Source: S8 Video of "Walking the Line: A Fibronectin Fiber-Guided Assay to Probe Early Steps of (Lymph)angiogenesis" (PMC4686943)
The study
The authors coat gelatin-covered microcarrier beads with a confluent layer of human endothelial cells, lymphatic (LEC) or umbilical vein (HUVEC), and place them on single fibronectin fibers pulled by hand from a droplet and laid on a transparent silicone sheet. They follow the cells by time-lapse, with or without the growth factors VEGF-A and VEGF-C.

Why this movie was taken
It is one of the example time-lapses behind the tracking of cell movement, here with HUVEC. Cells and fiber are unlabeled; imaging is phase contrast with a 10x objective, so there are no colour markers. Single panel: the large round object at the left is the bead and the long thin line is the fiber. Beads and fibers were incubated together for about 6 h before filming. The printed clock (hours:minutes) ends at 17:45; over 72 frames this implies about 15 min per frame, although the methods say 10 min. The first clock label is partly overprinted. Scale bar 50 µm. Whether growth factor was added is not stated for this movie.

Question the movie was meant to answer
How do HUVEC from the bead behave and move over time in the presence of the fiber?

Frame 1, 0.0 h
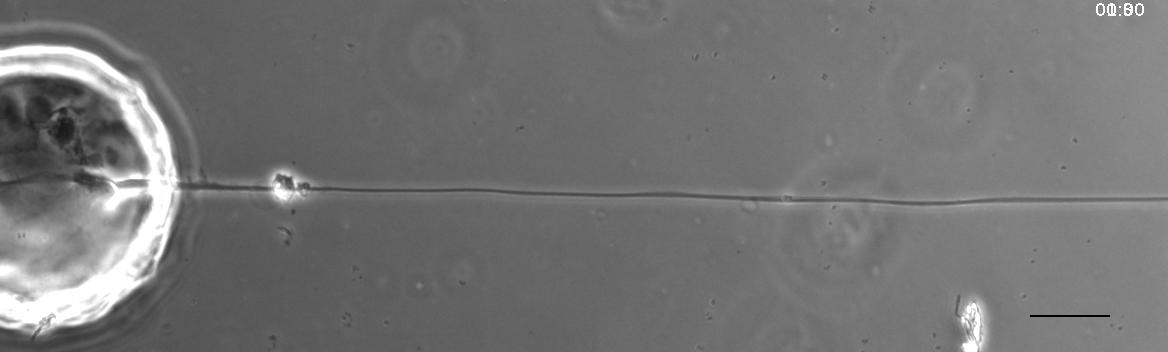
Human umbilical vein endothelial cells coat a gelatin-covered bead as a confluent sheet, much as they line a vessel, held to each other by junctions such as VE-cadherin and to the gelatin by integrins. The fibronectin fiber gives them a single adhesive path out of that sheet. In other work, endothelial cells bind fibronectin through integrins such as α5β1 and αvβ3, extend actin-driven protrusions and pull forward with actomyosin, while VEGF can promote the invasive, leading behaviour of sprouting. Whether VEGF is present here is not stated. The assay reduces early angiogenesis to one line: does a cell leave the monolayer, how fast does it travel, and do neighbours follow?

About 6 h after bead and fiber were brought together, no cell body has clearly emigrated. The fiber runs beneath the bead and out across the silicone, thin and bare for most of its length. Where it meets the bead it looks thicker and darker, with a branched bright structure just inside the rim; this may be a cell gripping the fiber and starting a protrusion, though the bead's strong phase halo hides cell borders. The small refractile clump on the fiber, about 70 µm from the bead, is probably debris or a rounded, detached cell.

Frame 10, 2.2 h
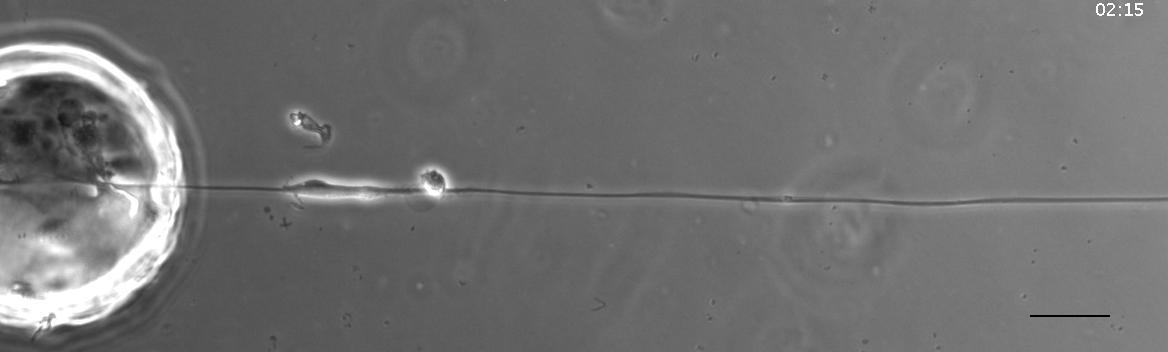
A single endothelial cell has left the monolayer and is migrating outward along the fibronectin. By 0.5 h its body bulges from the fiber just outside the bead. It then stretches into a spindle and moves slowly near the rim before traveling farther, reaching roughly 40 µm/h overall; the repeat of the opening image at 1.5 h is not a retreat. Its elongation fits adhesion confined to one narrow track, with actin-driven extension in front and myosin-driven retraction behind. About 60 µm of fiber separates its rear from the bead, with no visible link or follower, so this is solo escape rather than a connected sprout.

The thicker fiber seen at the start was probably this cell's leading process, since that stretch is now thin. The refractile clump was not a fixed object: it has moved about 90 µm, staying ahead of the cell body, so it is probably debris or a rounded cell pushed or carried by the front. Independent migration remains possible.

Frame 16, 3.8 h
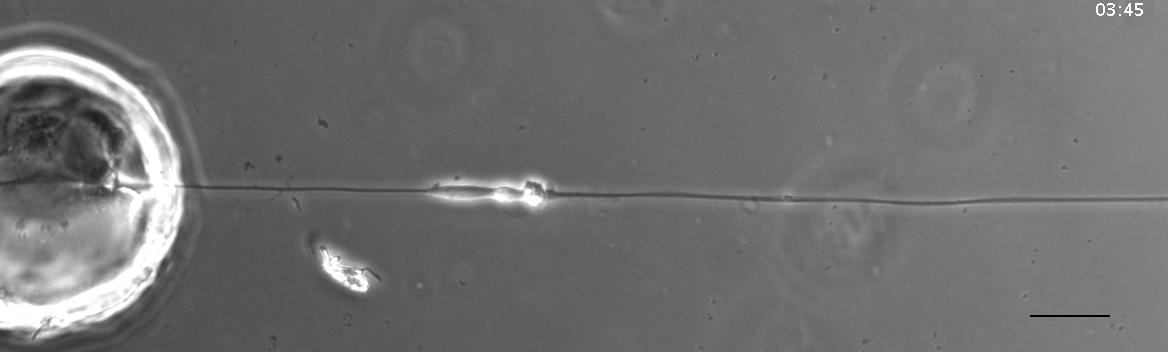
The lone endothelial cell keeps migrating away from the bead, first at a steady pace and then with an abrupt pull-in of its rear. Until 3.5 h its tail creeps forward at about 40 µm/h while the body stretches and fills the gap behind the refractile clump. Between 3.5 and 3.8 h the tail jumps roughly 35 µm, and the distance from tail to clump shortens from about 90 to 70 µm as cytoplasm bunches near the front. This fits a front that advances steadily while rear adhesions hold, until myosin-driven tension and integrin release free the tail; adhesions and forces are not seen directly.

The clump also advances at about 40 µm/h and kept nearly the same lead until that contraction, which favours cargo held on the leading process over an independently migrating cell. A speck at the tail moves with it too.

Cells on the bead continue to rearrange around the fiber, but no follower emerges; some 150 µm of bare fiber now lies behind the leader, so it remains a solo migrant.

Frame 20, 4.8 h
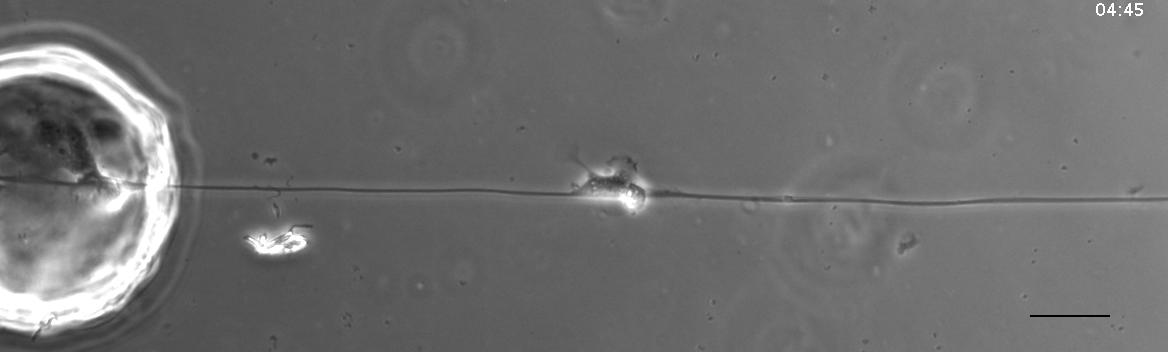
The endothelial cell has sped up and repeated its stretch-and-release cycle. Until 4.5 h its tail and the refractile clump at its front both advance at roughly 60 µm/h, faster than the earlier 40. Between 4.5 and 4.8 h the tail then leaps about 50 µm while the clump keeps its pace, halving the distance between them from about 70 to 35 µm. A second such jump suggests that rear detachment is episodic, probably actomyosin tension building until integrin bonds give way, while the front advances more evenly.

The cell body, already swelling by 4.5 h, becomes compact with irregular projections off the fiber. These may be retraction fibers from the released rear or exploratory protrusions with little to grip. A thickened stretch of fiber ahead of the clump is probably the leading process, still holding the track.

The clump swings from one side of the fiber to the other, consistent with cargo on a cell wrapped around it. Cells on the bead keep reshaping at the fiber, but none follows; about 250 µm of fiber behind the leader is bare.

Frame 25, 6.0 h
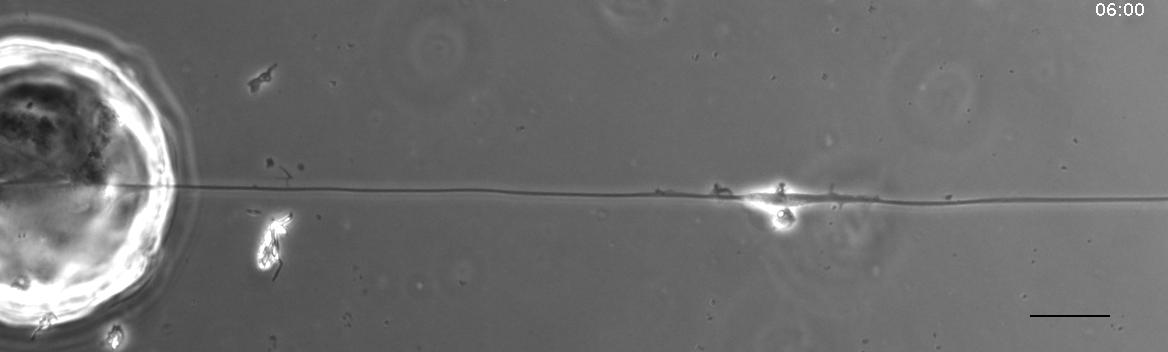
The endothelial cell keeps migrating alone and goes through another stretch-and-release cycle, its refractile clump averaging about 75 µm/h. Until 5.2 h the cell stays compact, with a thin process reaching some 40 µm backward off the fiber. By 5.5 h the clump has jumped about 35 µm and the body lies stretched along the track; by 5.8 h the rear has sprung forward a similar distance while the clump gains only about 10 µm. This revises my view of an even front: both ends now advance in bursts, probably as protrusion and rear-adhesion release alternate.

The cell also leaves something behind: a small dark knot stays on the fiber where its trailing edge lay at 5.2 h, on a stretch that was smooth before. It is probably membrane torn off at a strong adhesion; other migrating cells leave retraction fibers in their wake (PMC9786993).

At 6.0 h the cell flattens into a spindle again, extending along the fiber both ways. The off-fiber process has gone without redirecting the cell, suggesting a retracting tail or failed exploration with little to grip.

Bead-bound cells still reshape at the fiber, but apart from that knot about 340 µm of track is bare and carries no follower.

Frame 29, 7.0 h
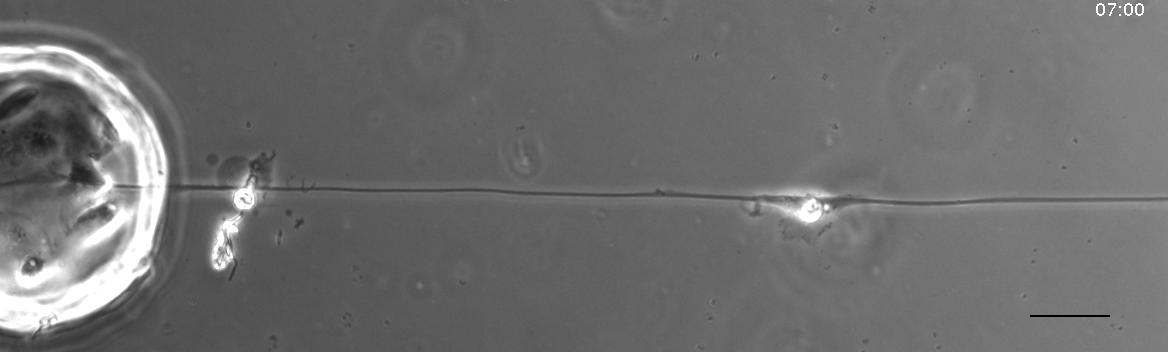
The endothelial cell nearly stalls on the fiber, interrupting its run of stretch-and-release bursts. It first reaches both ways: at 6.2 h fine processes run along the track from each end and the cell spans about 140 µm. Neither wins. The outward process draws back by 6.8 h and the bead-facing one by 7.0 h, while the refractile clump gains only about 15 µm in the hour, against about 75 µm/h before. The body becomes more compact, with short, irregular projections off the fiber. The cell is thus still attached and protruding; probably two competing fronts leave protrusion and traction poorly polarized. It also sits over a small mark that was on the fiber before it arrived, so a local change in the fiber, or drag from the attached clump, could slow it as well.

On the bead, dark, sharp-edged cell outlines reshape where the fiber enters, perhaps as cells pull on it, but none crosses the rim. The round refractile body touching the fiber at 7.0 h was off it at 6.8 h, beside a pale, ghost-like disc; this is more likely shed or dying cell material than a follower. The leader remains alone.

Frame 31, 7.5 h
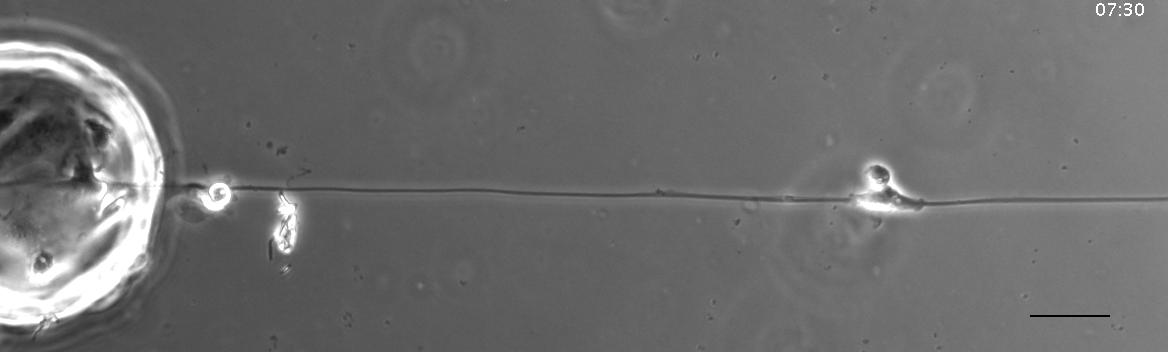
The endothelial cell ends its near-stall and resumes outward migration, starting from the rear. By 7.2 h its rear has pulled in about 30 µm while the front gains only about 10, leaving a compact body; by 7.5 h the front has extended roughly another 30 µm along the fiber and the rear has followed by a similar distance, so the cell travels without stretching. Contraction before extension fits rear adhesions releasing under actomyosin tension before actin-driven protrusion rebuilds the front, so the pause was reversible.

The refractile clump advances about 20 µm per step and now stands off the fiber as a smooth sphere, joined to the cell by a short neck. Its roughly 15 µm width makes a rounded cell or large cell remnant more likely than loose debris.

Beside the bead, the round body keeps touching the fiber and shifts about 15 µm back toward the rim, while the irregular mass separates from it. The fiber between rim and body looks thicker, possibly a process from a bead cell, but no follower has clearly emerged.

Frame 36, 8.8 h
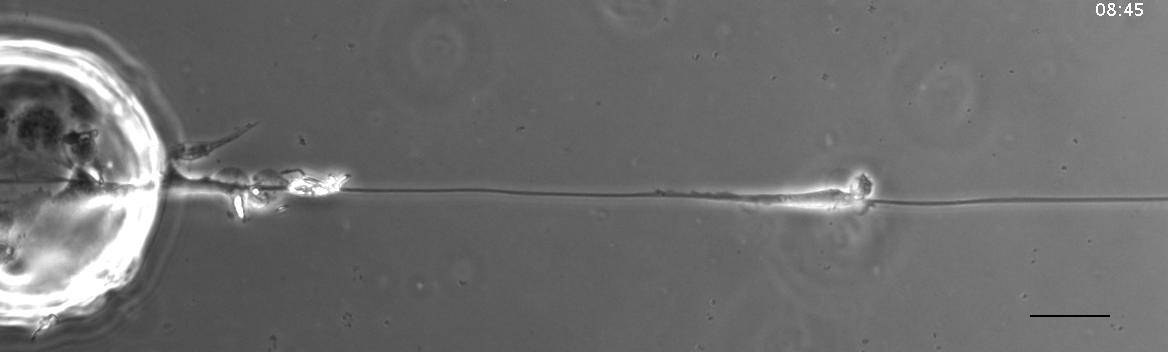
The lone endothelial cell reverses polarity and begins extending back toward the bead. At 7.7 h thin processes reach along the fiber both ways. By 8.2 h the outward one has largely withdrawn, and by 8.8 h the bead-facing end has lengthened by roughly 100 µm into a long taper. The outward recovery I described at 7.5 h was therefore brief. The body and its refractile clump retreat only about 10 µm, so protrusion leads translocation; the clump now sits at the rear, supporting attached cargo. Probably Rac activity, which organizes the protrusive front in other migrating cells (PMC13279283), has shifted to the opposite end; the trigger is unseen.

Beside the bead, a second cell has probably begun emerging: from 8.0 h a thick process coats the fiber, extending about 60 µm from the rim by 8.8 h and still joined to the bead. Dark rounded domes on it may be blebs or stuck remnants. The irregular mass now lies on the fiber at its tip, probably captured by the process. The tailed object near the rim arrived across bare silicone, so probably drifted.

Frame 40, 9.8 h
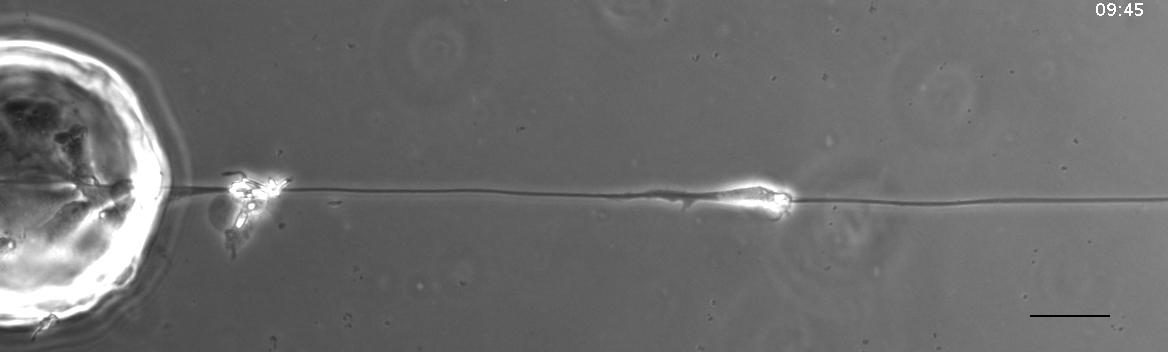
The lone endothelial cell turns its reversal into travel, its whole length now sliding back toward the bead. Its bead-facing tip advances about 15 to 20 µm per frame, apart from one halt between 9.0 and 9.2 h, when it reaches the knot of material the cell left on the fiber on its way out. A dark bulge gathers in the process just behind, and by 9.5 h the tip has moved on over the knot, which can no longer be made out; the cell may have engulfed it. The refractile clump at the new rear moves about 25 µm by 9.5 h and another 25 µm by 9.8 h, so the cell stays roughly 120 to 130 µm long. Protrusion at the new front and release of the old one are thus already nearly matched, probably with actomyosin pulling the rear free in bursts. The clump now lies against the rear instead of standing off on a neck, still behaving as attached cargo.

The possible second emigrant beside the bead is withdrawing. The irregular mass at its tip moves back by about 40 µm, and the process thins to a short taper by 9.8 h. Retraction probably drags the mass, though rearward surface flow could contribute. The pale domes shift around the fiber, favouring stuck remnants over blebs. Nearly 200 µm of fiber still separates the two, so direct contact does not explain the leader's turn.

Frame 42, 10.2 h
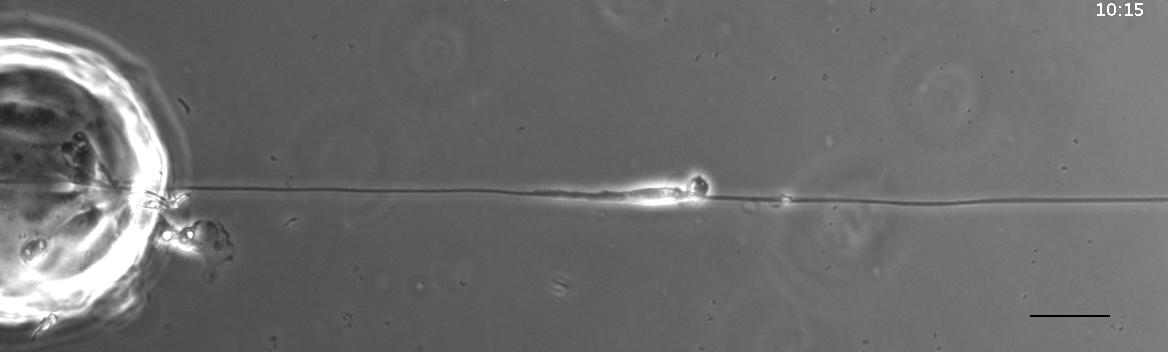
The lone endothelial cell now migrates efficiently back toward the bead, its reversed polarity established. Its rear snaps in by about 40 µm by 10.0 h and gains only about 10 µm more by 10.2 h, while the new front advances roughly 25 µm in each step and restores the long taper. Together they average about 100 µm/h, among its fastest travel. A bright refractile fleck stays fixed on the fiber where the rear was at 9.8 h. A fainter mark sat at this spot before the cell first arrived, so the cell has probably left membrane, or a piece of the clump, snagged on an existing irregularity where it had stalled. The rest of the clump still trails at the rear, swinging off the fiber as a sphere.

Beside the bead, the second cell's process has withdrawn, leaving thin fiber at the rim. The irregular mass is drawn some 60 µm inward until it overlaps the rim, supporting the idea that retraction hauls it. The pale, ragged sheet next to it is probably cell remnant. Over 200 µm of bare fiber still lies between leader and bead.

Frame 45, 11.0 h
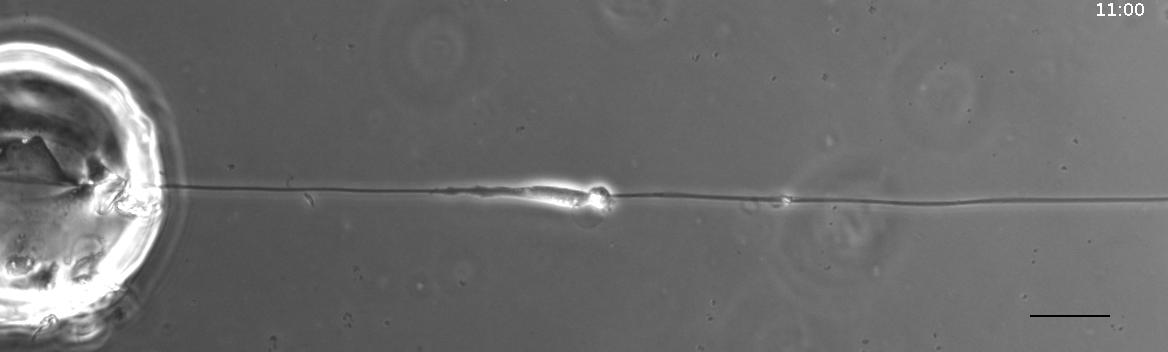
The lone endothelial cell settles into smooth, coordinated migration back toward the bead. Its leading taper and the refractile clump at its rear each advance about 60 µm, in steps of roughly 20 µm per frame, so the cell holds a length near 115 µm and averages about 80 µm/h. Without the earlier stretch-and-snap, actin-driven protrusion and rear release are probably balanced, with adhesions turning over fast enough to prevent tension building up. The clump swings across the fiber yet keeps pace, still behaving as cargo, while the fleck left behind stays put.

At the bead, the irregular mass moves inside the rim beside the fiber, extending the earlier inward haul. The ragged sheet outside is gone by 10.5 h, drawn under the bead or drifted away. Bead cells rearrange, and by 11.0 h a sharp, straight edge converges on the fiber, suggesting a cell under tension anchored there. No follower emerges, and about 170 µm of bare fiber separates the returning cell from the rim.

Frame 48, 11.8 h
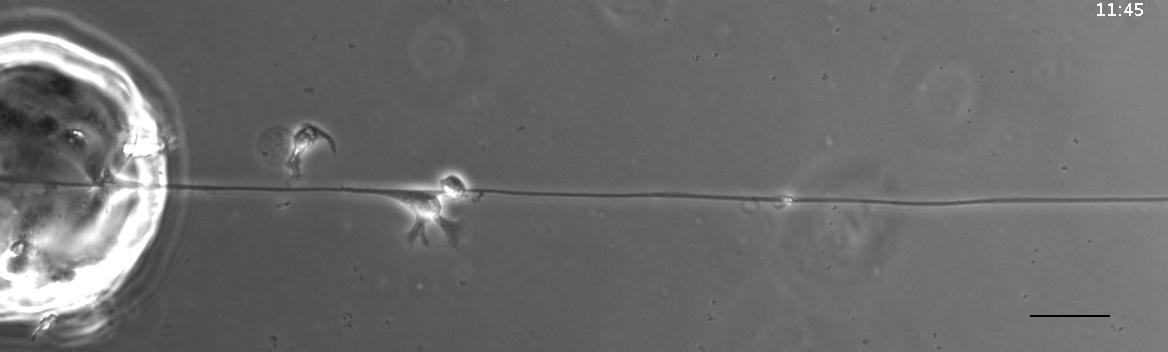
The lone endothelial cell keeps returning to the bead but gives up its slim, track-bound shape and spreads sideways off the fiber. A small foot appears beneath its leading taper at 11.2 h, widens into a ragged fan by 11.5 h and stays in place. By 11.8 h the body has been drawn about 10 µm off the fiber to that spot, with two fans reaching over the silicone. The fans probably grip adsorbed or cell-deposited protein, so traction is no longer confined to the fibronectin. The rear clump advances about 90 µm but the tip only about 60, shortening the cell to roughly 80 µm: contraction again outpaces protrusion.

On the bead, the sharp edge at the fiber bends, then disappears, probably as tension releases. The irregular mass slides about 35 µm along the rim across the fiber, likely carried by rearranging cells. The tailed object with its pale disc travels some 240 µm over silicone in 15 minutes, so it is drifting remnant. No follower emerges; about 110 µm of bare fiber remains.

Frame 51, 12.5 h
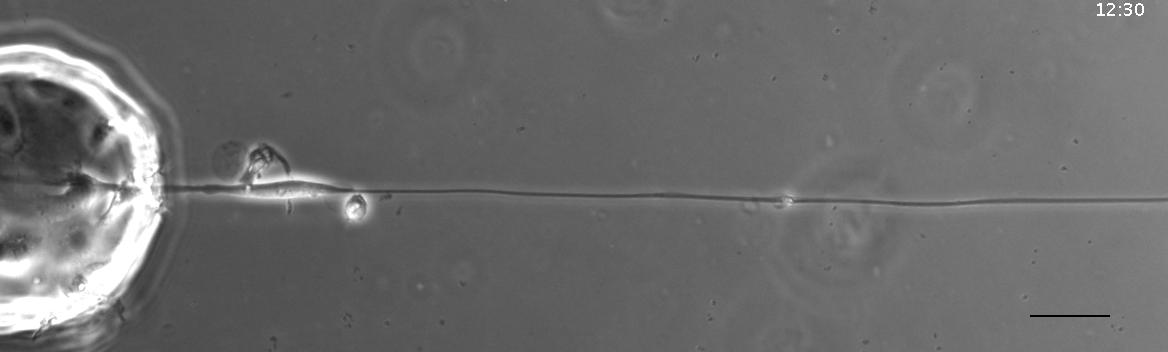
The lone endothelial cell abandons its sideways excursion and returns to a slim spindle on the fibronectin, still heading for the bead. By 12.0 h the two fans have given way to one process trailing about 45 µm off the fiber, and by 12.2 h it is gone and the body is back on the track. The off-fiber feet therefore gave only temporary traction; weaker adhesion there probably yielded to actomyosin pull. The rear clump keeps up as cargo, advancing about 60 µm overall (roughly 80 µm/h), though its steps shorten toward the end.

By 12.5 h the body's front is some 55 µm from the rim, and the fiber between looks thickened. That is probably the leading process, but a process from a bead cell is possible, so contact remains unproven. The tailed remnant now touches the cell's front without visibly blocking it.

On the bead, cell edges again fold and converge on the fiber, suggesting traction, while the irregular mass slides about 25 µm back along the rim onto it.

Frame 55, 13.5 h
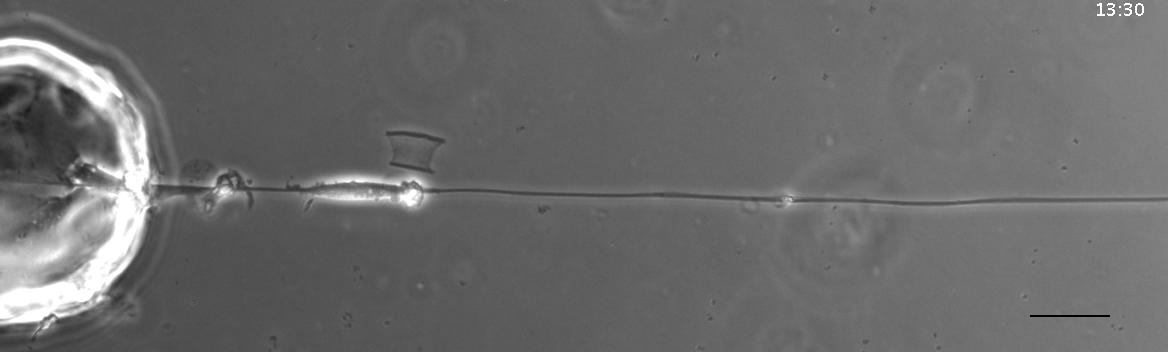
The lone endothelial cell reverses polarity a second time and heads away from the bead again without having rejoined the monolayer. The turn is under way by 12.8 h: the refractile clump is already carried outward, reaching about 17 µm by 13.0 h, while the leading process that had reached toward the rim breaks into beads and withdraws. By 13.0 h most of the fiber between cell and rim is nearly as thin as bare track, so that process was probably the cell's own, as I proposed at 12.5 h; a short stub near the rim may belong to a bead cell. The bead-facing end of the body then withdraws about 20 µm per frame, leaving roughly 90 µm between rear and rim by 13.5 h. Protrusion at the old rear with collapse of the old front would give this order; the overall pace is modest, about 35 µm/h.

A brief touch on a bead cell is a possible trigger, as is obstruction by the tailed remnant, but neither is shown. The frame-like debris was still far away when the turn began.

By 13.5 h a thin wedge flanks the fiber just outside the rim, probably a new protrusion from a bead cell. It appears after the leader has turned, so it cannot itself be the trigger. Inside the rim, sharp cell edges remain drawn toward the fiber, suggesting traction, but no follower has cleared the rim.

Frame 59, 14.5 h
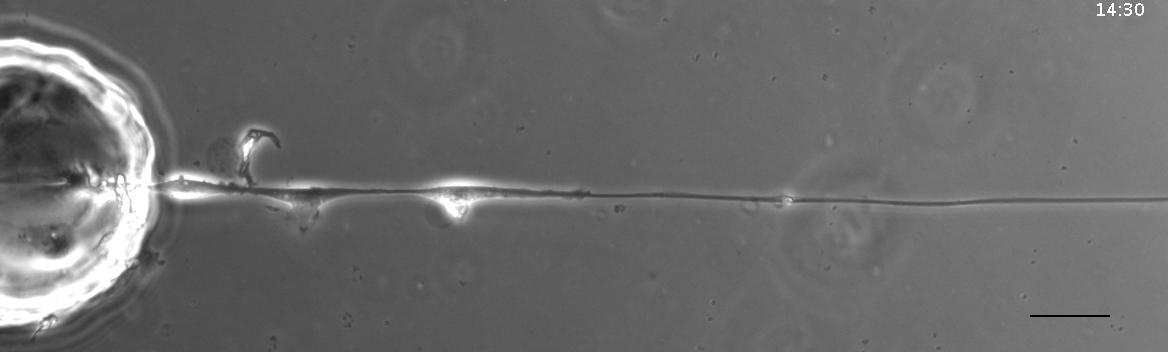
The bead monolayer now releases a follower, so the lone endothelial cell no longer has the fiber to itself. The wedge beside the fiber was its start: by 13.8 h the emerging cell spreads a thin, ragged lamella over the silicone. By 14.0 h it has gathered into a spindle outside the rim. Its body then moves outward at very roughly 100 µm/h, with a small fan off the fiber, possibly gripping deposited protein. By 14.5 h a second swelling lies just outside the rim, probably another cell emerging behind it; one long cell with two bulges is less likely.

The leader keeps heading outward. A process, probably actin-driven, extends about 85 µm beyond the refractile clump, while the rear draws in and the clump gains only about 25 µm.

The follower emerged after the leader had already turned, so its advance does not explain that reversal, though an earlier touch near the rim is not excluded. About 50 µm separates their bodies, and the fiber between looks thickened, so their processes may touch; junctions or a continuous sprout are not shown.

